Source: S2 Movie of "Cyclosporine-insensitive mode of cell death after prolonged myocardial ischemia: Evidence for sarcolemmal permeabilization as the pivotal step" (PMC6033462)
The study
The authors use confocal microscopy in isolated, Langendorff-perfused rabbit hearts to follow mitochondrial permeability transition (MPT) and sarcolemmal permeabilization (SP) in individual ventricular myocytes during reperfusion after 60-80 min of global no-flow ischemia.

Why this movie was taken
It is the full image sequence behind a single-myocyte example from a Control heart, treated only with the uncoupler BDM (20 mM) to stop contraction. The view is the posterior left ventricular surface during reperfusion, as one merged panel. Green is TMRM, which reports mitochondrial membrane potential; its abrupt loss from a cell is used as the sign of MPT. Orange is YO-PRO1, a normally cell-impermeable nucleic acid dye; its uptake is used as the sign of SP, with the strongest signal in nuclei. 2D images were generally taken every 15-60 s; the exact interval here is not stated. No clock or scale bar is visible in the frames supplied. Yellow arrows in the first frame are not explained in the available text.

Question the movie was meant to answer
How do the TMRM and YO-PRO1 signals change over time in an individual myocyte during reperfusion, and how are the two changes related in time and space?

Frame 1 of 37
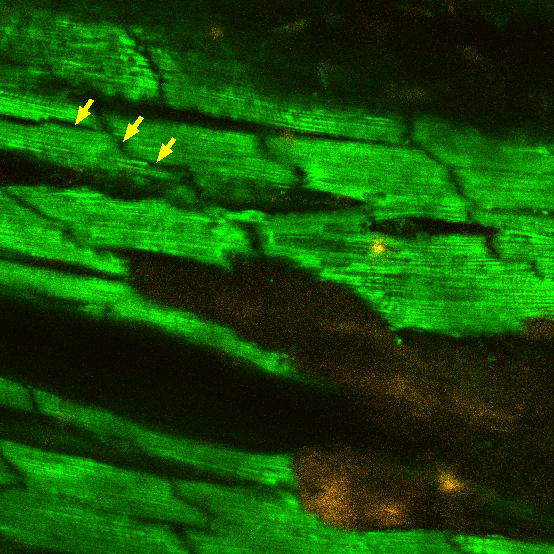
These ventricular myocytes on the surface of a reperfused rabbit heart form a branching sheet, joined end to end at intercalated discs, which show as dark, stepped lines across the fibres. Mitochondria packed in rows between the myofibrils normally hold a strongly negative inner-membrane potential that drives ATP synthesis and draws in cationic TMRM. An intact sarcolemma keeps YO-PRO1 out. Ischemia followed by reperfusion threatens both barriers: in other work, calcium overload and oxidants favour opening of the permeability transition pore, which collapses the potential, while ATP loss and mechanical stress can weaken the sarcolemma. The movie asks how the two failures relate in one cell.

Most myocytes here have kept or regained mitochondrial potential, since TMRM fills them in fine longitudinal rows. Others have already failed: a central cell, the myocytes continuing beyond its end, a short segment at the edge of the view and a round-ended cell below all lack TMRM and carry diffuse YO-PRO1. It is strongest in the lower cell, where brighter patches are probably nuclei. Their order of failure predates the movie. Their TMRM-loaded neighbours stop sharply at the shared border, so injury is cell by cell. One YO-PRO1 spot lies over polarized myocytes and may be a non-myocyte nucleus. The arrows follow borders of still-polarized cells, perhaps marking the myocyte to watch.

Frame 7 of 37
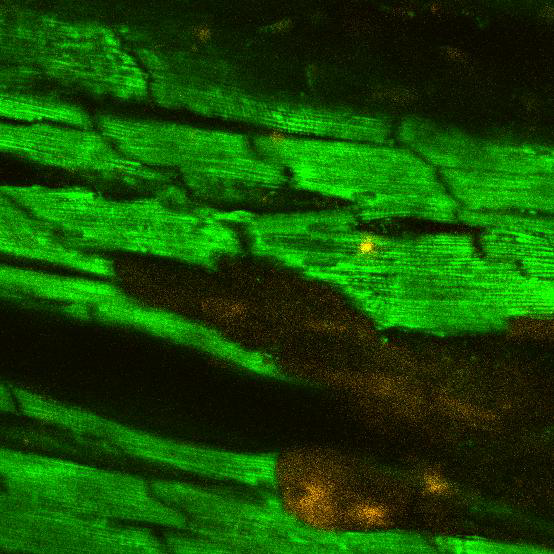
The already failed myocytes are still taking up YO-PRO1, while none of the polarized cells has visibly joined them. In the central TMRM-negative cell, an elongated patch now stands out from the diffuse cytoplasmic signal and lies along the cell's long axis. It is probably a nucleus: dye entering through a leaky sarcolemma fluoresces far more once bound to nucleic acid, and DNA concentrates it. The two patches in the lower cell are also somewhat brighter and fit the two nuclei common in rabbit ventricular myocytes. The tissue has shifted a little, so a small focus change could contribute to this sharpening.

Neighbouring myocytes, including those the arrows marked, keep TMRM in their mitochondrial rows right up to the borders of the dead cells. Their sarcolemma and mitochondria are therefore holding despite that contact, perhaps because gap junctions to the injured cells have closed, as high calcium and acidity are known to cause. The opening image is held until just before this frame, so the real interval may be short.

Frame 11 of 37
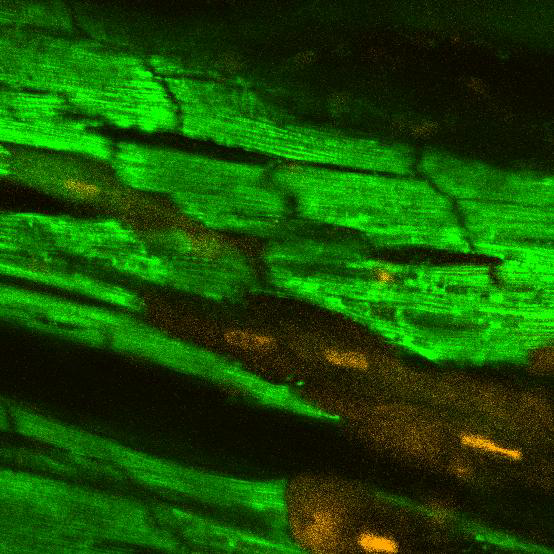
A myocyte that was still polarized at the last look is now failing, and its sarcolemma leaks visibly before all its mitochondria depolarize. YO-PRO1 is just detectable at frame 9. At frame 10 it lies along the whole visible length, strongest at the places where two nuclei will appear. One place lies among mitochondria with full TMRM, where the dye is about twice background; the other lies toward a disc, where TMRM was weak from the start. Between them, the last bright rows vanish. One image later, TMRM around the first nucleus has fallen to about 40% and its rows have dissolved into a smooth haze, brighter farther out than toward the middle. Depolarization therefore seems to run from the middle toward that outer end, behind the dye.

A smooth haze is what TMRM released from mitochondria into the cytoplasm should look like. A local leak could admit calcium and tip mitochondria into MPT, but calcium was not imaged. In cultured neonatal rat myocytes calcium rises first, and dye entry comes after MPT (PMC6366697), so the order may depend on cell and dye.

The tissue shifts and deforms at this step, but the cells alongside keep their TMRM. In the cells already dead, nuclei brighten as dye keeps binding DNA; the central one now shows two, fitting a binucleate myocyte.

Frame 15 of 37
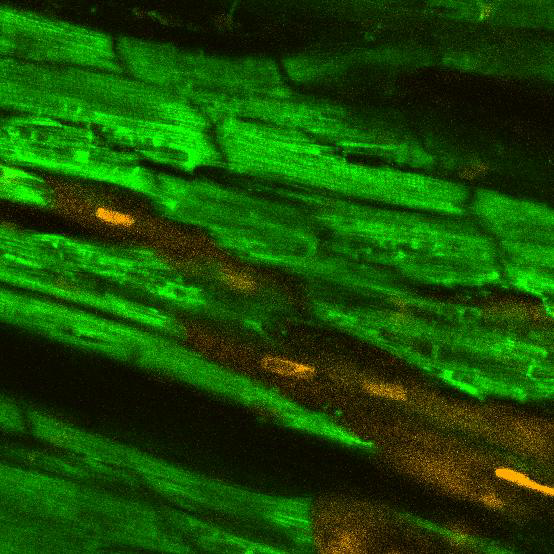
The failing myocyte has now lost both barriers along its whole visible length. Its TMRM haze is nearly gone by the next image, while YO-PRO1 fills the cytoplasm and one nucleus brightens quickly. The freed TMRM has probably escaped through the leaky sarcolemma. A second, fainter nuclear patch fits a binucleate cell.

A second myocyte segment fails in the same interval, at an end beside a disc and below a dark cleft. YO-PRO1 first rises there while the mitochondrial rows are still bright; then TMRM drops within two or three images to about a quarter of its starting level. The depolarized block has sharp edges, and the rows next to it keep more than half of their signal. This again fits a leak visible before complete depolarization, perhaps with incoming calcium tipping mitochondria into MPT. The focal plane is drifting, so a dead cell at another depth could still contribute.

Drift may also explain the wider TMRM dimming and the near disappearance of the presumed non-myocyte nucleus. TMRM now outlines small, dark, rounded spaces in some polarized cells. They are smaller than the stained nuclei and may be vacuoles from swelling. In the cells dead from the start, nuclei go on loading dye, and a thin, elongated one is now among the brightest.

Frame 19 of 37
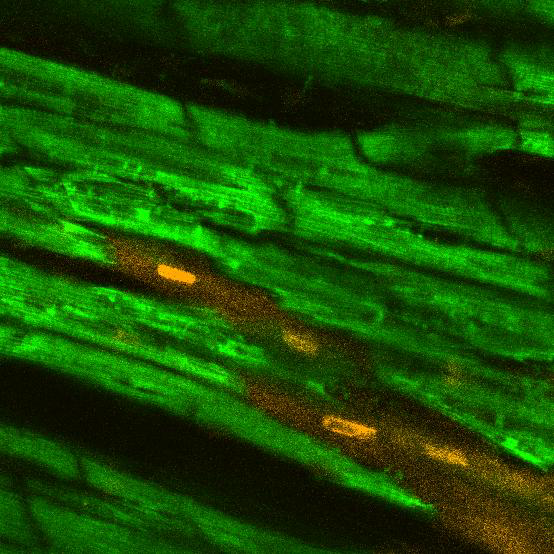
The second segment completes its failure, and no other myocyte visibly collapses. Beside its disc, TMRM sinks to about a third of that in the rows next to it, and YO-PRO1 climbs a little further, then levels off with no nucleus in view. Neither change spreads into the adjoining rows before the view jumps, just before this frame, and leaves the segment out of sight.

In the cells already dead, YO-PRO1 keeps entering through the leaky sarcolemma and binding DNA: their nuclei brighten steadily from image to image, and in the central cell, dead since the opening, one shows a stronger rim, probably because chromatin is denser at the nuclear edge. The newly failed cell loads faster: its main nucleus is already near the top of the measurable range, and its cytoplasm now carries more dye than the central cell's. This slow accumulation contrasts with the quick loss of mitochondrial potential, so brightness reports both time since the leak and its size.

A polarized neighbour that meets a dead cell end to end keeps its TMRM up to their stepped border, so depolarization has not crossed the disc.

Small, faint YO-PRO1 patches are becoming clearer within two areas that still hold TMRM rows. They could be myocyte nuclei gaining dye before MPT, which would fit early sarcolemmal leak, or nuclei of non-myocytes or dead cells at another depth.

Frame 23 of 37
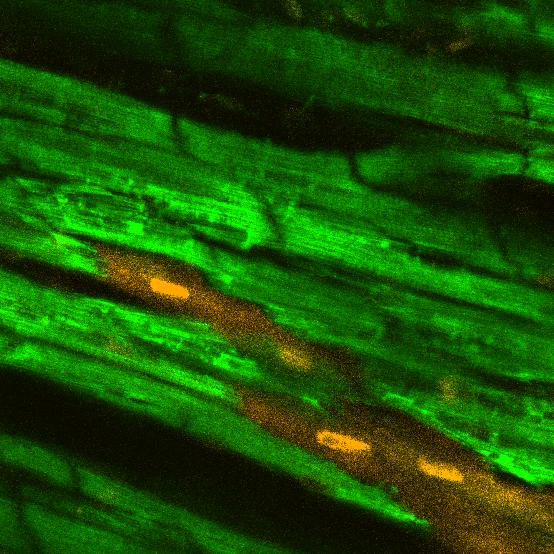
No new myocyte fails in this interval; the injured cells keep loading YO-PRO1 while their polarized neighbours hold. In the lower dead cell in view, the central one of the opening, the nucleus that had a bright rim is filling in and its partner brightens, so dye is still binding DNA. The upper cell's main nucleus already looks saturated, so it can no longer report further uptake. Its cytoplasm can: that signal, probably dye bound to RNA, rises by about a third here, and the lower cell's rises nearly as much. The leaks are therefore still open.

The dead cells keep their elongated shape and stepped ends. Calcium entering a leaky myocyte would normally drive hypercontracture, but BDM blocks contraction. This probably limits both shortening and mechanical tearing of attached cells.

Of the faint YO-PRO1 patches within polarized areas, one brightens modestly and the other hardly changes, and the TMRM rows around both remain. That weakens the idea of myocytes about to undergo MPT and favours nuclei of non-myocytes or of cells at another depth, although a very slow leak remains possible.

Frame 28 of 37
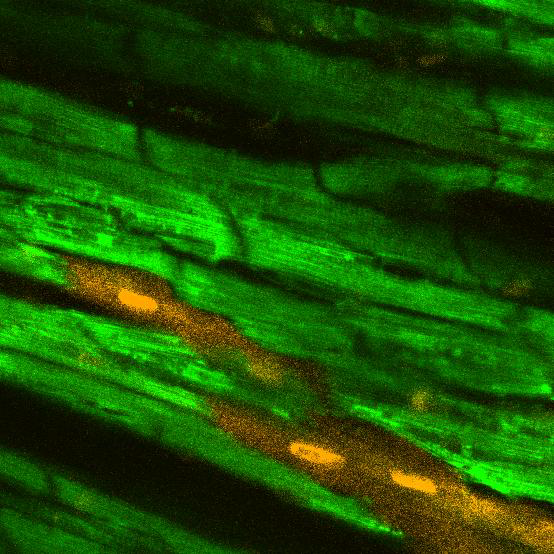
Dye loading in the injured myocytes is slowing, and no further cell visibly loses mitochondrial potential. In the lower dead cell, YO-PRO1 fills most of the nucleus that began with a bright rim, and its partner is now almost uniformly bright. Cytoplasmic signal in both cells gains roughly a fifth, clearly less than before. With both barriers already gone, this reports dye still reaching nucleic acid, perhaps nearing equilibrium, rather than a new injury step.

The upper cell's second nuclear patch has dimmed and stays blurred, while its partner remains saturated. Both should share one leaky cytoplasm, and bound dye should not leave only one of them, so this nucleus has probably slipped partly out of the focal plane, which fits the TMRM haze overlapping it; unequal uptake is less likely.

Polarized myocytes keep their TMRM rows up to the stepped end of the upper dead cell, so longer contact with it has still not spread depolarization. One faint YO-PRO1 patch among polarized rows looks more distinct, but the surrounding TMRM does not fall, leaving its cell of origin uncertain.

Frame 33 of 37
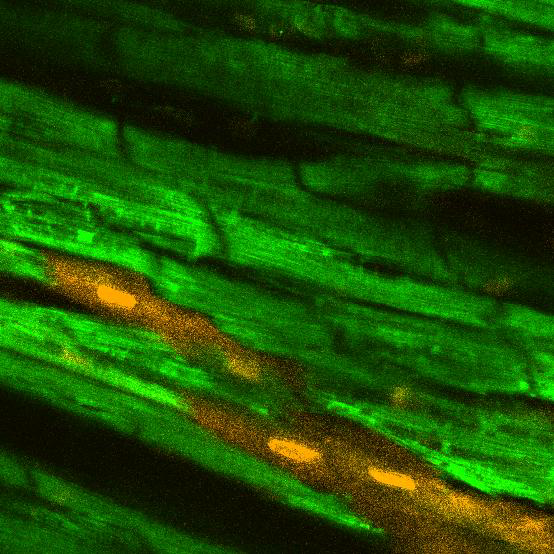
No further myocyte collapses in this interval, but one faint YO-PRO1 patch is strengthening inside a region that still holds TMRM, in the polarized myocytes alongside the upper dead cell. It becomes clearer over several images, whereas the patch among polarized rows on the other side of the dead cells does not. This partly revives the idea of a myocyte nucleus gaining dye through a slow leak before MPT. The TMRM rows there have blurred without being lost, and tissue elsewhere has also softened, so a focus shift or a non-myocyte nucleus remains possible.

In the dead cells, loading is levelling off. The lower cell's rimmed nucleus no longer fills, its partner is at the top of the range, and cytoplasmic signal is nearly flat. The upper cell's second nucleus is brighter and better defined, probably because the focal plane has moved closer to it again.

The second failed segment, below the dark cleft, is just re-entering the edge of the view with TMRM still missing and YO-PRO1 still inside. TMRM also stops sharply at the upper dead cell's stepped end, so depolarization remains confined to individual myocytes.

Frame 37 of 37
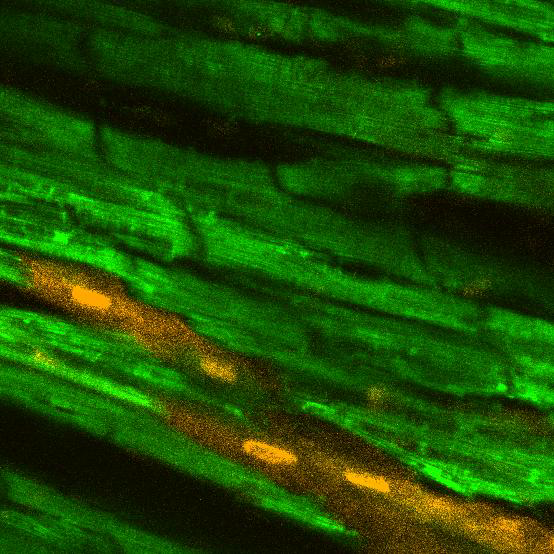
No further myocyte loses mitochondrial potential before the movie ends, and dye loading in the dead cells has essentially stopped rising. Cytoplasmic signal stays flat, the upper cell's main nucleus remains saturated, and the lower cell's once-rimmed nucleus stays mottled rather than filling further. Nucleic-acid sites reached by the dye may be near equilibrium, although the nuclei are also close to the top of the measurable range. Only the upper cell's second nucleus brightens and firms up, probably as it comes into focus.

The second failed segment has moved back into view beside its disc. It still lacks TMRM and still holds YO-PRO1, while rows next to it remain polarized. Its failure has therefore lasted and has not spread.

The faint YO-PRO1 patch among the polarized myocytes alongside the upper dead cell persists but no longer clearly strengthens, and TMRM remains around it. A slow leak heading for MPT therefore gains no support, although the cell that owns this nucleus remains unknown.

Polarized neighbours still hold TMRM up to the dead cells' edges. Across the movie, the collapse followed closely showed YO-PRO1 inside the cell about one image before the mitochondria around its nucleus lost their potential, and the second segment followed the same order. Focus drift and only two examples leave causation open.

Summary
Ventricular myocytes rely on two barriers: the inner mitochondrial membrane, whose potential retains TMRM and drives ATP synthesis, and the sarcolemma, which excludes YO-PRO1. No clock is visible, so times are frame numbers; the first six frames repeat one image, and the view jumps between frames 18 and 19.

At frame 1 most myocytes are polarized, but several have already lost TMRM and admitted YO-PRO1. One more myocyte, whose border matches the arrows, is still polarized at frame 9, when YO-PRO1 is barely detectable in it. At frame 10 dye lies along the cell and at two nuclear sites; at frame 11 TMRM around the first nucleus has dropped to about 40% as a smooth haze; by frame 12 it is almost gone. A second segment, beside a disc, goes the same way over frames 11-16, leaves the view by frame 19, and returns by frames 33-37 still without TMRM.

From frame 19 the dead cells load more dye onto nucleic acid, at a slowing rate that levels off around frame 30. Adjoining myocytes keep TMRM up to the dead cells' borders, so failure stays cell by cell. BDM, by blocking contraction, probably limited hypercontracture and tearing.

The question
The movie shows the two changes nearly together, with YO-PRO1 entry visible slightly first. At frame 10 the dye was about twice background among mitochondria that still held full TMRM; their potential collapsed one image later. Dye was already spread along the cell, while TMRM loss ran from the middle toward one end within about two images. The second segment showed the same order more slowly. Nuclear and cytoplasmic staining then continued for many images, so brightness lags the leak.

The paper's other movies help. In a second Control event, TMRM loss sweeps along the myocyte, and dye appears in its far end before the sweep arrives. With CsA, a nucleus stains for several images while TMRM is still high. With H2O2, a wave of depolarization leaves a lasting TMRM haze and no evident dye filling of the myocytes, so mitochondrial failure alone need not open the sarcolemma this quickly.

Early leak therefore fits as a trigger, but does not prove cause: focus drifted, calcium was not imaged, and TMRM loss alone does not prove pore opening. In cultured neonatal rat myocytes calcium rises first and MPT precedes entry of a similar dye (PMC6366697).

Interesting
1. The newly failed myocyte overtakes a cell dead since frame 1. Its main nucleus nears the measurable limit by frame 18, while the older cell's rimmed nucleus levels off only around frame 25 and stays mottled; its cytoplasm ends about 60% or more brighter. Leak size or access to nucleic acid may differ between cells. Moderate confidence, because focal depth also matters. Test with z-stacks and impermeant dyes of several sizes.

2. Polarized myocytes touching dead cells hold TMRM through frame 37, without obvious YO-PRO1 spread. Elsewhere gap junctions can pass injury and hypercontracture between myocytes (PMC12325465), so they may have closed here, or BDM may have removed the contraction that spreads damage. The containment is clear, but the mechanism is a guess. Test with calcium imaging and with dye transfer or photobleaching recovery between neighbours, while altering connexin43 gating.

3. Small, dark, rounded spaces appear among TMRM-bearing mitochondria in some myocytes from about frame 11. Some lie next to the second segment that fails. They could be swelling vacuoles, dilated T-tubules or lipid droplets, and could mark injury before failure. Low confidence, because drift changed the plane. Test with extracellular dextran, membrane and lipid dyes, and electron microscopy of the same region, then follow whether these cells later die.

